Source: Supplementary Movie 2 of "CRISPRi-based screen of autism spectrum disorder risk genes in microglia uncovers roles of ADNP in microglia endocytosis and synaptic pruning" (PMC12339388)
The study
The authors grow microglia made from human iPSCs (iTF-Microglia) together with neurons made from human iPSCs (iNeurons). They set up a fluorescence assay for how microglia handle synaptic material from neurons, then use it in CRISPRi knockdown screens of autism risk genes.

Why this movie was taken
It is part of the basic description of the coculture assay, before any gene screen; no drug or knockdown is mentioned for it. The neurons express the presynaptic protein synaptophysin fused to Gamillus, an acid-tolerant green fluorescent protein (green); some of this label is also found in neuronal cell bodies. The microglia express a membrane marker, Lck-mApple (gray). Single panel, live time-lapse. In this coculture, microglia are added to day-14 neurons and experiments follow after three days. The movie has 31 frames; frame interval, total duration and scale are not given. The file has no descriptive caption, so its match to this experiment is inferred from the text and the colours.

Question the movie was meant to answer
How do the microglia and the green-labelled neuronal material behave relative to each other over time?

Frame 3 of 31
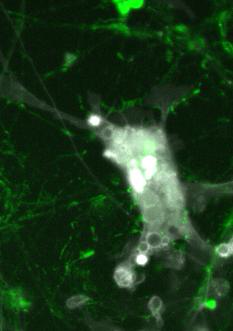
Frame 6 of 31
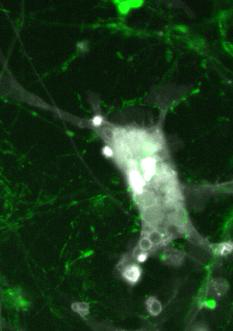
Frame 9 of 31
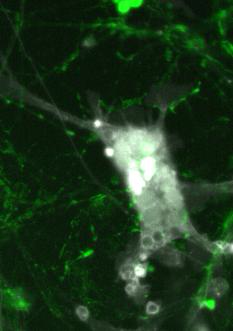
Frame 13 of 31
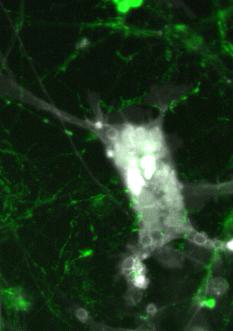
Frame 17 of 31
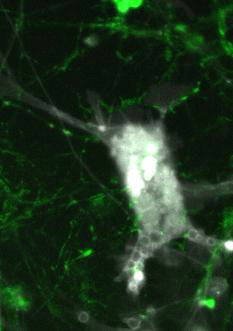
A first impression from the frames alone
A drifting Gamillus particle appears to be caught by a ruffling site rather than by a dedicated cup. Seen in frames: the particle wanders beside the process (1-8), touches the creased membrane ball in frame 9, overlaps it in 10 while an arc of membrane sweeps out, lies inside the folds by 11-12, and then moves with the cluster. The folds were already ruffling before contact. Established: macropinocytic ruffles can enclose particles that come close. Inference: this would be opportunistic capture of loose neuronal material during bulk fluid sampling, which differs from recognition and stripping of a synapse. It matters for the assay, because a Gamillus uptake readout could partly report macropinocytic activity.

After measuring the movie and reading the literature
Loose neuronal particle is enclosed at ruffling microglial tip
In one event, a free-floating bit of green-labelled neuronal material meets a microglial tip that was already ruffling and is surrounded by its folds within about a minute; the movie cannot say whether this was chance capture or ordinary phagocytosis, and the paper already shows this same event as phagocytosis.

What cannot be tested comes first. Deciding between chance fluid-gulping and phagocytosis needs dextran in the same cell, a quencher to prove sealing, a receptor block, and counts at ruffling and quiet sites. The movie has none of these and offers one capture (1 particle, 1 cell). Movie 3 gives no second case and Movie 1 has no microglia.

What is seen is clear. The green particle jumps about 8 pixels per frame from the start, while neurite puncta stay within a pixel. It is loose, so this event is not the stripping of an attached synapse within the movie. The tip was already throwing up folds, at four to six times background change. The particle is 5 pixels from the membrane ball in frame 9, and membrane fills the ring round it from frame 10 onwards. It then stays with the tip: the spread of its offset falls from about 9 to 2-3 pixels. Step-by-step coupling is weak (correlation 0.24), and the green is nearly hidden in frames 18-27, so its identity with the green body in frames 28-31 is inferred.

'Rather than by a dedicated cup' is not supported. In frame 10 a curved sheet extends beside the particle, and one frame later it is folded against it. A cup growing from a ruffle would look like this; macrophages enclose opsonised red cells that way under receptor control (PMC7948798). Yet the opposite reading survives. In frames 4-6 the particle overlapped quieter membrane and was not kept, which mildly favours the ruffle over stickiness, if they truly touched.

The source paper shows this very particle in Fig. 2D as phagocytosis into a cup. Its text describes uptake from neurites, which this example does not show. Population data give recognition some part: annexin V and TREM2 knockdown lower uptake, only partly. Trypan Blue has no effect. None of these separates loose debris from attached synapses, and dead neurons are common in neuron-only cultures. I first cited dextran data as separating fluid uptake from the assay. Fig. 5E shows a strongly Dynasore-sensitive signal, with p = 0.12 for knockdown and 2-3 wells, so I withdraw that argument. ADNP knockdown also raises surveillance area in coculture, and raises Gamillus uptake but not beads.

Verdict: a real capture of loose material at a ruffling tip, mechanism untested, already figured in the paper. What is left is modest: in this example, cargo shown as synaptic uptake was already free. How often that holds is unknown.

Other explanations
1. Passive trapping during macropinocytosis, no recognition (about 30%). For: ruffling precedes contact; particle is loose; clear vacuoles; 1 overlap with quieter membrane gave no capture. The clear vacuole lumen measured has no green excess (25.6 against 26.5), compatible with fluid uptake. Against: cup-like arc; side ruffles of Movie 3 hold no visible green, though no free particle was near. Untested: dextran in this cell. 
2. Held in open folds or overlapping in depth, not sealed (about 15%). For: single view; weak step correlation (0.24); green lost in frames 18-27. Against: retained offset, compact green body in 28-31; population signal resists Trypan Blue (Supp. Fig. 3C), not this cell. 
3. Stripping of an attached synapse during the movie: disfavoured for this event, since it is loose from frame 1. Where it came from earlier is unknown. 
4. Drift or compression artefact: not supported; static puncta move under 0.7 px.

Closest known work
Nearest: PMC7948798 (opened). Macrophage ruffles extend and roll over opsonised red cells and become cups; it cites Patel and Harrison 2008 on ruffles capturing C3bi-opsonised particles (original not found). Same: ruffle first, then enclosure. Differs: macrophages, opsonised red cells, receptors tested. 
PMC3406100 (opened): ruffles stop passing bacteria, including a motile non-invasive strain. Differs: swimming bacteria; non-motile ones showed no preference. 
PMC5964317 (opened): microglia nibble attached presynaptic boutons without phagocytic cups. 
PMC10548173 (opened in part): microglia engulf isolated synaptosomes; TREM2 and phosphatidylserine (abstract). 
Abstract only: PMC8355319 (ruffle collisions form macropinosomes), PMC10533836 (false positives in engulfment flow assays). 
Left as new: one example in an iPSC-microglia and neuron coculture, with the cargo seen loose before uptake.

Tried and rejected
Drift and compression artefact: not supported. Directed approach: reaching the ball in 3 frames in 11% of simulated walks, three aligned steps in 2%, window chosen afterwards; not used as proof. Locked co-movement: weak, correlation 0.24. Other mobile particles to raise the count: none usable in Movies 2 or 3. Ruffling versus quiet contact: 1 retained at the ruffling tip, 1 run of overlaps with quieter membrane not retained (frames 4-6, depth unknown); too few to compare. Dropped: my earlier argument that dextran data separate fluid uptake from the assay, after opening Fig. 5E. All 10 searches used; no paper found on macropinocytic capture of synaptic debris by microglia, in open papers only.

